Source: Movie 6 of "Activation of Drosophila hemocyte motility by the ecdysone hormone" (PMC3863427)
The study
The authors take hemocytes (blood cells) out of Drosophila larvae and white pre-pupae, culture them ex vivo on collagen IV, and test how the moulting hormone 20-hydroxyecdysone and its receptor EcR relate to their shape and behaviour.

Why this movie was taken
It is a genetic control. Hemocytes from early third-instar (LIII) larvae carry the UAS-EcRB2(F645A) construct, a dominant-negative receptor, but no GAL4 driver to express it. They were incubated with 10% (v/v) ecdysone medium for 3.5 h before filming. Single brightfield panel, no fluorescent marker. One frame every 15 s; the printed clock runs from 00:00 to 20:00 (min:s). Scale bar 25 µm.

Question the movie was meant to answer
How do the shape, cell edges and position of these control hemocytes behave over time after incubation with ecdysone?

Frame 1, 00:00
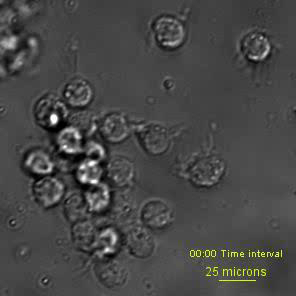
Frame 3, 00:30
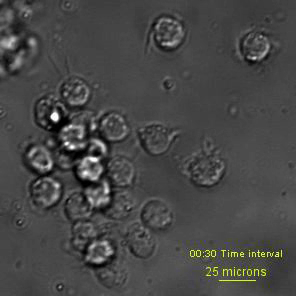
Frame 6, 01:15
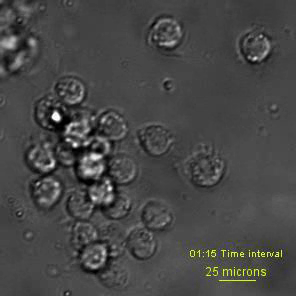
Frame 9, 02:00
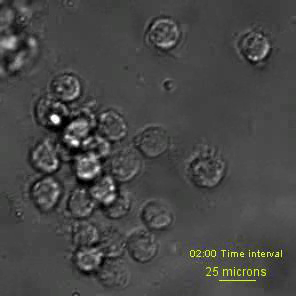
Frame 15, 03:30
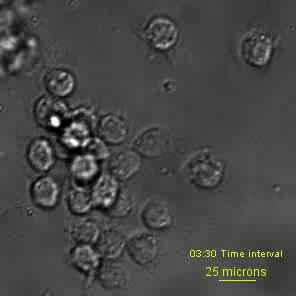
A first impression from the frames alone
The topmost hemocyte approaches a clump, touches it, pauses, then protrudes from the opposite side and goes back: a contact-inhibition-like repolarisation. Seen: the cell drifts about 16 µm toward the clump in small, even steps with no obvious leading process. A stubby link appears at about 04:45-05:00 and a thin veil forms at the contact by 05:45. The cell then stays almost still until about 07:15. A straight process appears on the opposite side (faint at 07:45, clear by 08:30, about 25 µm by 09:30) and the body moves back toward it, ending near its start. Established: embryonic Drosophila hemocytes show contact inhibition of locomotion, in which contact is followed by loss of forward motion and a new protrusion facing away. Inference: the individual notes describe these stages separately, but in order they look like one collision response, here in a cultured larval cell with a delay of about 3 min. Alternatives are a tether that pulled and then slackened, or chance reversal. This is one event, and the clump's identity is unknown.

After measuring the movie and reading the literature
Blood cell reaches clump, then turns back
One cultured fly blood cell moved toward a clump, very probably touched it, paused, grew a long process sideways and moved back; with a single event, and with the paper very probably showing this same cell as its example of ordinary turning, we cannot say that the touch caused the turn.

The event is real, but it is one event, and the test that would show contact as its cause (many collisions against matched cells without contact) cannot be run here.

The topmost cell travels about 17.5 um to the upper left, nearly stops from about 05:15 to 07:30, then returns about 10 um by 11:00 while a process up to 28 um long stands on its right. The reader missed the lead: a fine fan of filopodia points upward in the first frame and toward the clump by 03:00-04:30.

Physical contact is likely. When a link appears at 04:45, a bright part of the clump that had been steady within about a pixel jumps, moves about 6.5 um by 05:45 and relaxes. Part of this lies between compression refreshes, but the refreshed frame at 06:00 still shows it. The shift is sideways rather than toward the cell, and the clump is out of focus and unidentified. A stub on the right appears at 06:30 and the long process at 08:15.

For a contact effect: the order resembles embryonic hemocyte collisions, and none of five comparison cells went out and back as far (0.4-6.2 um against 16.3 um). Against it: the process is about 135 degrees from the clump but only about 100 from the link; neighbours block much of the perimeter; and the cell stays pressed against cluster neighbours without being repelled. One of two isolated cells in the field swung its protrusions from bottom to top within about four minutes with nothing visible touching it. That shows re-pointing without contact, though not a long body reversal.

The paper describes the general behaviour: activated cells turn repeatedly, and at each turn stop and re-polarise. Its Fig. 2B example of a treated larval cell very probably is this cell; granules, fan, late process and path match by eye, although the last two printed times appear late. The clump was masked out. Figures 1, 3 and 4 and the supplement contain no collision analysis. Figure match and file order suggest Movie 5 (wild type plus ecdysone), by inference. Earlier work in a similar culture reports 4-7 turns per pre-pupal cell, and movement toward debris on contact.

Verdict: sequence partly confirmed, with lead, geometry and delay corrected. Ordinary turning about 55%, contact response about 30%, tether about 12%. The only part left as new is an unproven coincidence between one published turn and one probable contact.

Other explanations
(1) Contact-inhibition-like response to the clump, about 30%. For: order and timing; embryonic hemocyte collisions show lamella contact, slowing about 105 s later at microtubule alignment, and separation about 2 min after that; 0 of 5 comparison cells reverse as far. Against: n = 1; process only about 100 deg from the link; no repulsion from cluster neighbours; clump not shown to be living; by rough estimate a random direction in the unblocked arc would be this far away 16-18% of the time.

(2) Tether or grab that stretched and released, about 12%. For: clump spot displaced, then relaxes. Against: the cell does not recoil when the clump relaxes (frames 25-28); it returns about 2 min later with the new process; displacement is not aligned with the cell.

(3) Drift, focus or compression artefact, about 3%. Against: other objects move differently; displacement persists in refreshed frame 25.

Exploratory or phagocytic probing overlaps with the favoured reading: cell B caught a particle and kept it while its protrusions moved to another side.

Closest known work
PMC3863427 (source, opened): nearest result. Stop, re-polarise and turn in ecdysone-treated larval cells, very probably this cell; contact not discussed.

PMC3252279 (passages read): pre-pupal hemocytes ex vivo turn repeatedly; contact with dying tissue debris initiates movement toward it and binding, the opposite of repulsion.

PMC4398973 (passages read): embryonic hemocyte contact inhibition in vivo: contact, slowing, recoil, then protrusions away. Same order; differs in stage, labelled live partners and many collisions.

PMC4509518, PMC8321020 (search openings only, not opened): contact inhibition commentary; embryonic macrophage contact repulsion.

What is left as new: only that this turn coincided with probable contact with a clump masked out of the figure, n = 1. No test of contact inhibition in cultured larval hemocytes appeared in the 5 searches.

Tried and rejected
Tests that the contact claim needs and that could not be run: many collisions with process angles against non-colliding cells (1 event only); focus stack for contact; labelled or inert partners.

Run, and against the ordinary-turning reading: body out-and-back length, 16.3 um against 0.4-6.2 um in 5 comparison cells. The comparison is limited: 2 cells from the same movie, 3 from a pre-pupal movie with another scale, chosen by ease of tracking.

Rejected: whole-field registration (dominated by moving cells); polar texture at 18-30 px for the topmost cell (contaminated by neighbours, checked by eye); process lengths before frame 34 (weak threshold hits); the bright granule as a strong control (moves with its own cell); pixel registration to Fig. 2B (figure not in the sandbox). My first version said that a neighbour reversed 'just as strongly'; that holds only for its protrusions, not its body, and is withdrawn.

